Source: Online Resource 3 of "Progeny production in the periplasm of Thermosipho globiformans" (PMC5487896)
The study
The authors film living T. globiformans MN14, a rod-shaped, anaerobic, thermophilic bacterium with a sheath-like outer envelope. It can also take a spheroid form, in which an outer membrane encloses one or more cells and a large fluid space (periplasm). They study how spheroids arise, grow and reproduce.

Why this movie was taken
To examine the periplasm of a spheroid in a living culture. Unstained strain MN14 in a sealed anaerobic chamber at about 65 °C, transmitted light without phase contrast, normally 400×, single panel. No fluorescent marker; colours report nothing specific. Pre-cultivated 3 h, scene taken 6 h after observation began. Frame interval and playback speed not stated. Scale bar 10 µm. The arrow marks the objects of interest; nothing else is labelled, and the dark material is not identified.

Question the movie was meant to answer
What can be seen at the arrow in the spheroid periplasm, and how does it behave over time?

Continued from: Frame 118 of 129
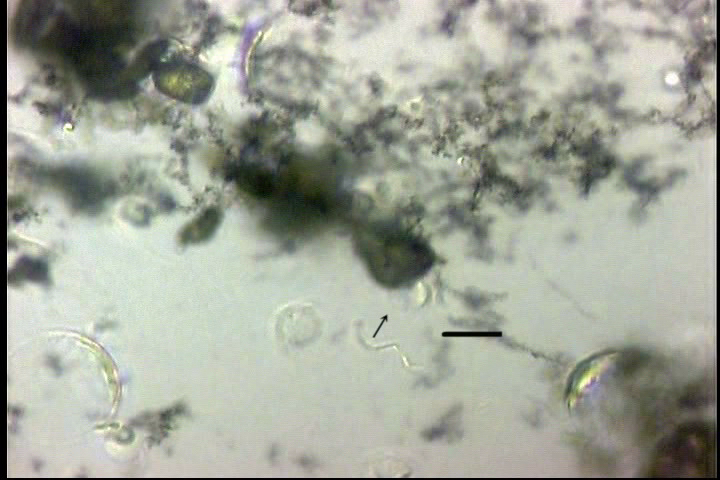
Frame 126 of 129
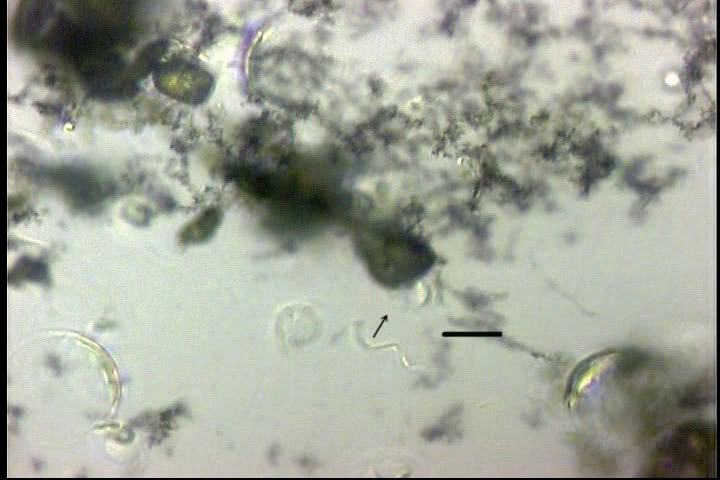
No spheroid grows, opens or divides, and loose bodies still only turn where they lie. The ring-like body beside the aggregates keeps its hooked inner outline, so it is neither rocking visibly nor being remodelled. The rod below the scale bar, almost lost before, returns as a faint tilted streak near its usual place. The thread above the large crescent ends with its lower tip bent flatter while its upper part stays in line, as a pliable filament pushed by thermal motion would.

The absence of growth does not mean the cells are inactive: even fast-growing thermophiles typically need tens of minutes to double, so a movie of seconds would show no growth, and its real duration is unknown.

The lasting speck beyond the arrow tip is now blurred but still in place, less than a micrometre from where it began. It has probably gone slightly out of focus. No enclosing membrane can be traced, so whether it lies in a periplasm rests on the study's description.

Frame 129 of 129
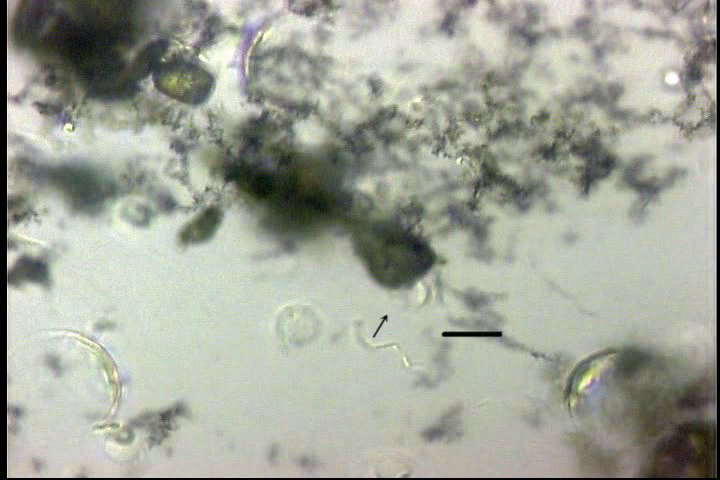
The movie ends with the spheroids' envelopes unchanged and the loose bodies still turning. The rod below the scale bar stays a faint, tilted streak and sharpens slightly, so it is still intact. The body beneath the pear-shaped mass keeps its crescent-like form in these last frames. Over the whole movie, however, its dark outer edge has moved about 0.9 µm away from the arrow and its contrast has risen by more than half. That is a slow, mostly one-way turn or shift with small reversals, probably a curved cell or vesicle turning on its attachment. The pale ring keeps its diameter and its dark spot, which has stayed within about half a micrometre throughout, so the spot is probably held near the envelope.

Of the two specks first seen beyond the arrow tip, one was lost early and one lasts, blurred, to the end. The lasting one has moved by little more than a micrometre, much of it together with the edge of the neighbouring body. It therefore behaves as attached or confined, not freely wandering. The study places particles in this periplasm; these frames do not show the membrane or identify the specks.

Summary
In a *T. globiformans* spheroid, an outer membrane encloses one or more cells in fluid, so loose objects inside could move by diffusion. Here the larger envelopes keep their size and position from frame 1 to 129, and no growth, division, bursting or swimming is visible. Real time is unknown, and about a quarter of the frames repeat the one before, so this does not show the cells are inactive.

Only small or slender bodies move. The rod below the scale bar is upright at frame 1, nearly lost at 43-54, a clear tilted streak about 4 µm long at 58-97 and faint again to the end. Its centre wanders by about 3 µm. It fades and returns, which argues against lysis; it is probably a cell or fragment turned and moved by thermal motion. The kinked filament flexes, most clearly between frames 54 and 58, and its free upper end shifts by about a micrometre. The body beneath the pear-shaped mass changes mostly one way: its dark outer edge moves about 0.9 µm from the arrow and its contrast rises by more than half. The pale ring keeps its diameter of about 8 µm, and a dark spot stays beneath its upper rim throughout. The ring-like body beside the aggregates and the aggregates themselves stay put, which excludes bulk flow.

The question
These frames answer it in part. At frame 1, two dark specks of about a micrometre or less lie roughly 1.5 and 2.5 µm beyond the arrow tip. The nearer one is lost by about frame 8, and fainter dots appear and fade nearby until about frame 32; these may be loose bodies passing through focus, but some could be noise. The farther one can be followed to frame 129, though blurred late. It stays within about 0.8 by 1.3 µm, only a little more than the apparent jitter of fixed specks, and much of its drift follows the edge of the neighbouring body. A free particle should have strayed farther while the rod turned and wandered as it did, so this speck is probably attached or closely confined. The enclosing outer membrane is never traced, so a periplasmic location rests on the study's description. Identity and fate remain unknown.

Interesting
1. The body beneath the pear-shaped mass looks like a bright crescent with a dark outer edge, curving around the side where the lasting speck lies. In another film of this study, a dish-shaped cell inside a spheroid looks much like this. The body may be such a cell in a small spheroid, with the speck in or on the same envelope. Their shared drift (frames 1, 35, 83, 129) supports a link, but a common attachment would also explain it; confidence is low. Membrane and DNA dyes with focal stacks would test this.

2. The dark spot beneath the pale ring's upper rim is present in every frame and moves by no more than about half a micrometre. It is probably a small cell or granule held at the envelope; that it is held is fairly likely, its identity a guess. Timed tracking through focus, with a membrane dye, would test it.

3. The kinked filament and the thread above the large crescent both flex, the first at its bends and free end, the second at its lower end. The first could be cells joined end to end within a shared toga, the second an emptied sheath. Their pliability is fairly sure, the identities speculative. Electron microscopy of the same filaments, or DNA and peptidoglycan labelling, would test it.

